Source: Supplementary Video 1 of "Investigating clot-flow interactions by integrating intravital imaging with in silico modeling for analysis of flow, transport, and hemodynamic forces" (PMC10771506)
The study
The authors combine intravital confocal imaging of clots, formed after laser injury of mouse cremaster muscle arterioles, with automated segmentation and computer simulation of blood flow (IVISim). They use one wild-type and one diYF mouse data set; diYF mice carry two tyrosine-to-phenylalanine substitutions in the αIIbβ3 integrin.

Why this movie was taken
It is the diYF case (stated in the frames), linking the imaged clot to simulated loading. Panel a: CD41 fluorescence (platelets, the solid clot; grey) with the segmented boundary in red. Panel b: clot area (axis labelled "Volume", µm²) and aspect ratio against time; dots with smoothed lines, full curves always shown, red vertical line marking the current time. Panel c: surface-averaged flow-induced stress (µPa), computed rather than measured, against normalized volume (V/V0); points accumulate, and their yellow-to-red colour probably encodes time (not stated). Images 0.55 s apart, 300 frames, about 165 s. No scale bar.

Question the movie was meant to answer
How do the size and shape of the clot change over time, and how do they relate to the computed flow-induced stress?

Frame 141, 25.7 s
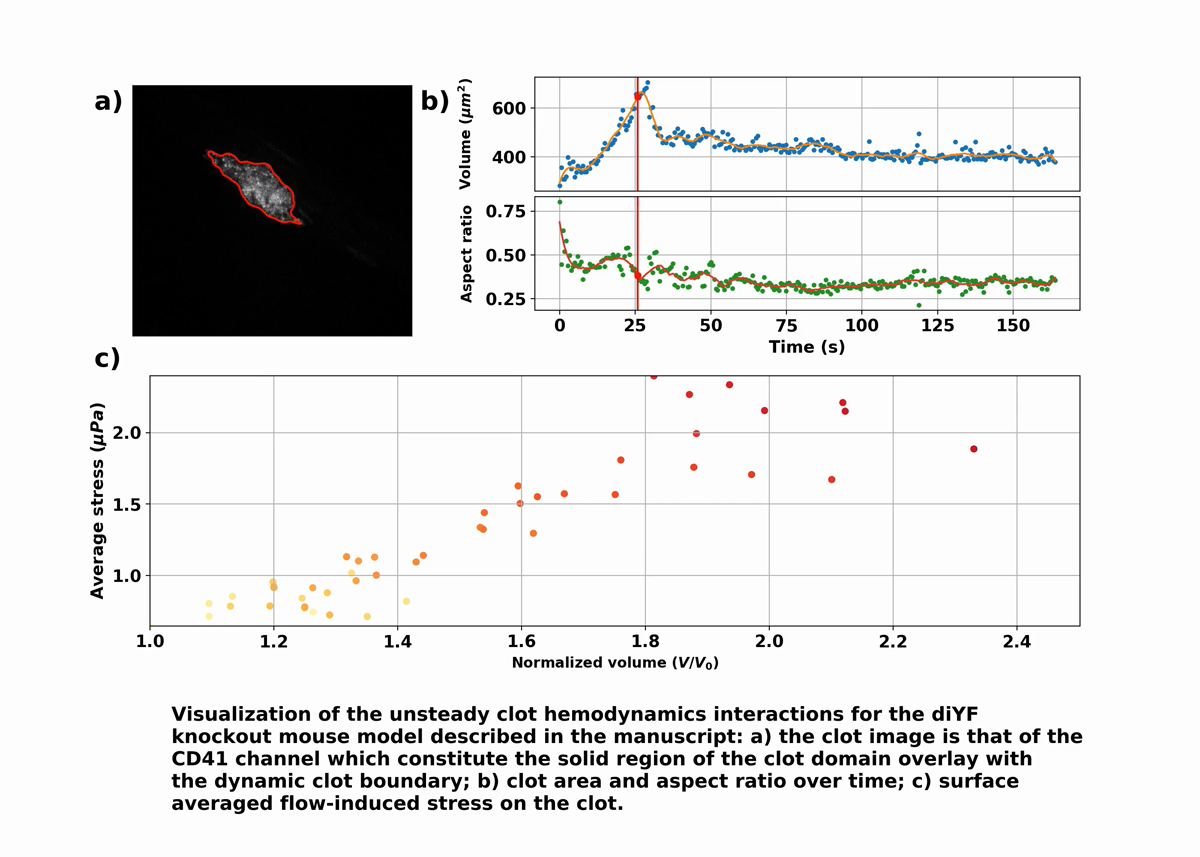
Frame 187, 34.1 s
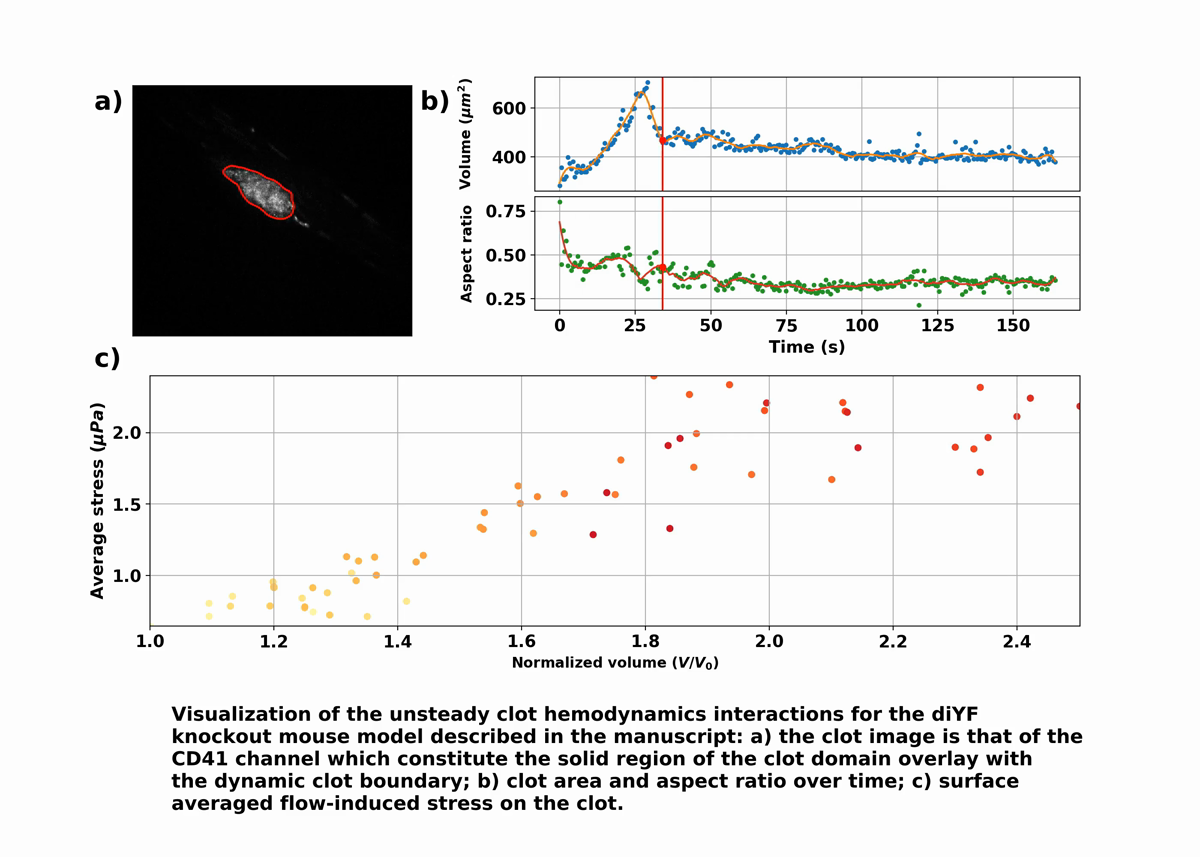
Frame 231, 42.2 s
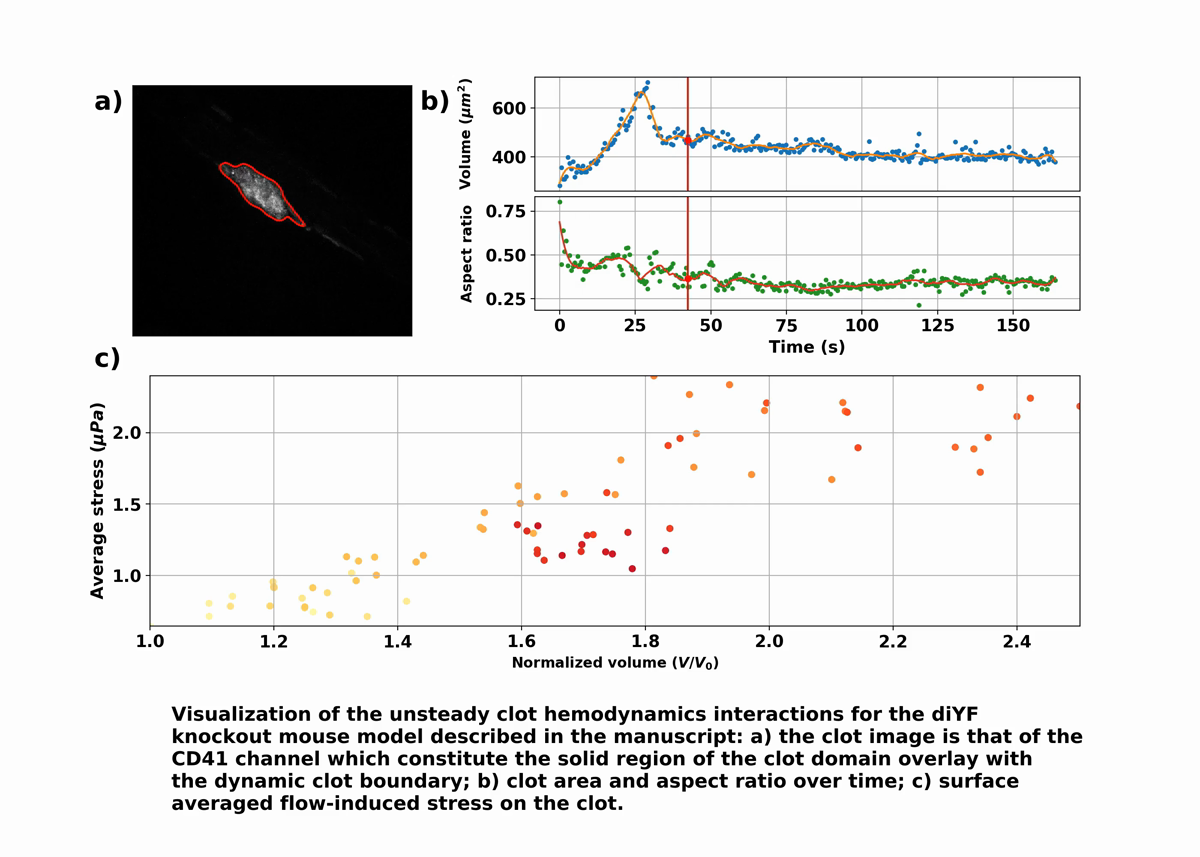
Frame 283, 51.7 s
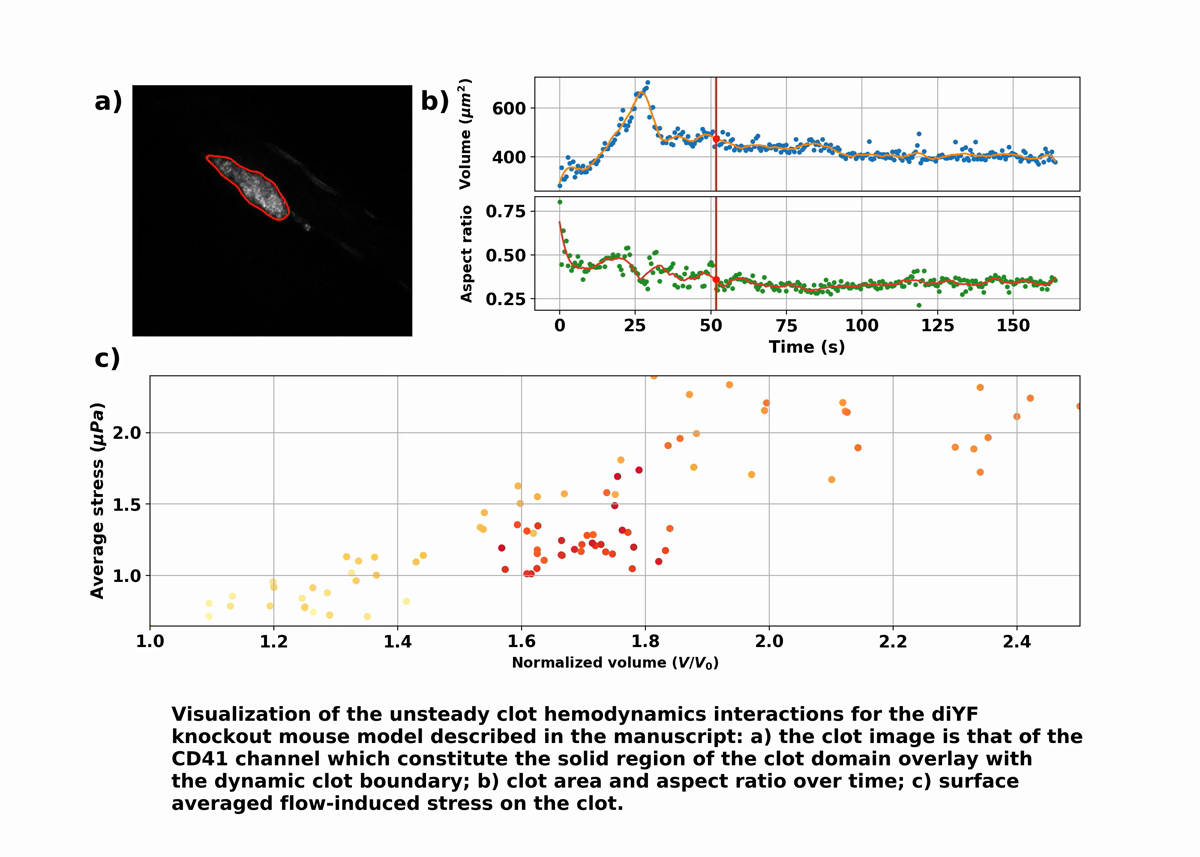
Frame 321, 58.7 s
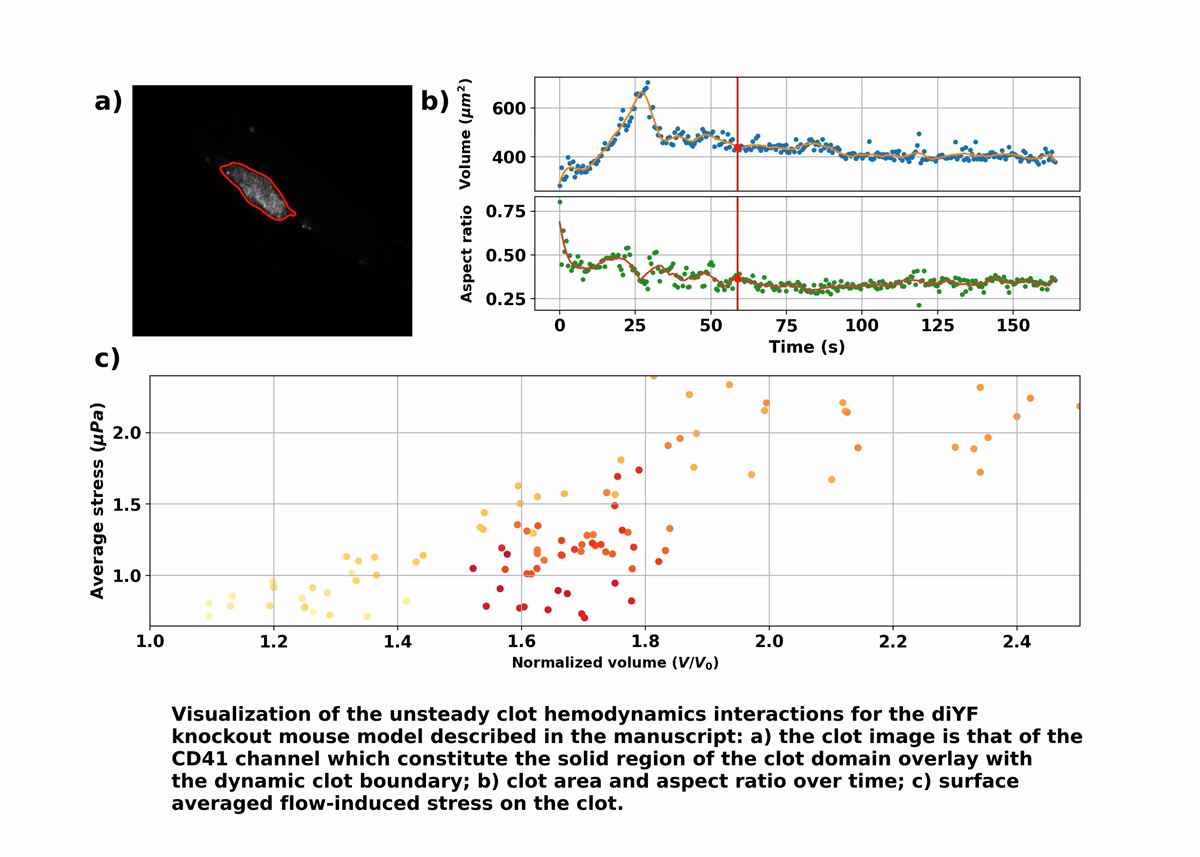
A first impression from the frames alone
A small wall site away from the plug repeatedly catches platelets. Seen: CD41 material sits just beyond the blunt end at 23–28 s, as a beaded strand at 32.7–34.1 s, as a clump from about 50 to 82 s, and as a spot near the same place at 156–159 s after a long gap. Passing streaks come and go while it stays. Inference: this may be a discrete adhesive patch, such as exposed matrix, VWF or an activated endothelial junction, rather than random debris. The returns after losses suggest that the site persists although individual attachments fail.

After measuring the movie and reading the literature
Vessel-wall spot beside clot repeatedly holds platelets
About 8 micrometres from the edge of one mouse blood clot, a short stretch of vessel wall held platelets on four separate occasions (one of them brief and much later), and most of the lots that could be followed crept slowly towards the clot before vanishing.

What cannot be claimed comes first. CD41 alone does not identify an adhesive surface; flow at the site was not measured; and a site that persists through the quiet period is not shown. From 84 to 157 s the place is no busier than neighbouring wall. The late return is one event, and 14% of late signal peaks (17 of 118) fall in the same zone, so chance remains possible.

What is seen is solid for one vessel. About 8 µm beyond the blunt end of the diYF plug, the wall is bright in most images from 22 to 84 s, unlike wall farther along or opposite. At 22-46 s this is mainly a strand leaving the plug tip, so it is not separate use of the site. After that there are four occupancies at every threshold from 20 to 40, ending at 64.6, 73.4, about 82 and 159 s. Three have clean starts; the first grows out of earlier diffuse material. In the gaps the signal falls to 6-23, within the range of passing streaks, while the plug stays in focus.

The clumps are not fixed. All 3 long tracks after 49 s move towards the plug, at about 0.13-0.21 µm/s, although a simpler fit of the third is weak. The plug moved less than 1 px meanwhile. No fluorescent link to the plug is seen during these occupancies: the zone between is as dark as when the site is empty.

The one other movie, wild type, shows similar clumps. All 11 tracked on one side creep towards the plug and all 3 on the other side creep away, so 14 of 14 go with the inferred flow. The behaviour therefore does not need the mutation, though two vessels cannot compare genotypes.

The best reading is reversible adhesion with slow creep along wall beside the plug. A slow-flow pocket probably helps: Fig. 8 marks pooled plasma at this corner. Whether the adhesive surface is VWF, exposed matrix or activated endothelium is untested.

The source paper describes the stagnant plasma region, but neither its passages read nor Figs 1, 2, 4-8, S4 and S5 report repeated occupancy. The nearest opened paper, PMC5576334, reports unstable diYF thrombi and weak adhesion; platelet translocation on VWF is known (abstract). What is new is the recurrence and creep measured here: a new instance of known behaviour.

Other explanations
1. Slow-flow pocket collects platelets with no special wall chemistry. For: Figs 1 and 8 show plasma albumin pooled at this corner; a published simulation finds stagnation zones up- and downstream of a thrombus. Against: compact clumps hold for many images. Flow speed at the site was not measured. Probability 0.2 alone; a likely contributor.

2. Tether from the plug holds the clumps. For: a strand links them at 22-42 s (link-zone median 41.5). Against: during the 50-82 s occupancies the link zone is 8.8, against 7.2 when empty, so no fluorescent link is seen. A CD41-negative tether remains possible. Probability 0.1.

3. One clump going in and out of focus. Against: plug sharpness unchanged and the clump changes shape; local focus at the wall was not testable. Probability 0.05.

4. Chance for the late spot alone. It is the only dwell of 4 or more images after 84 s, but late peaks are densest near the plug: 14% in this zone, not the 5% of a uniform wall.

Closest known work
Nearest opened: PMC5576334. DiYF carotid thrombi are loosely packed and repeatedly detach, and diYF platelets adhere less to collagen under flow. Same: weak attachment under arterial flow. Differs: large thrombi, not a small wall site beside a plug; and here the wild type also shows the behaviour.

PMC3788741 (opened): stagnation zones up- and downstream of a laser-injury thrombus. Same geometry; recurrent wall capture not found in passages read.

PMC10771506 (opened, source): same place described as stagnant plasma.

PMC5021522, PMC12335590, PMC3382782 (abstracts only): platelets tether and translocate, or adhere transiently, on VWF at injured wall.

Left as new: the recurrence, positions and creep speeds at one wall site in this movie, and the similar wild-type tracks. No new mechanism.

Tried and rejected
Phase-correlation registration failed its positive control (0.26 px for 3.6 px) and was replaced by direct correlation, which passed. The first image indexing doubled some images and its run lengths were discarded. My earlier estimate of about 5% for the late spot assumed a uniform wall; measured late peaks give 14%. My earlier claim of arrivals within about 0.5 µm was too tight. Defocus, exposure flicker (157.0 s) and tissue drift were rejected as causes of the 50-82 s events. A diYF-specific effect is unsupported.

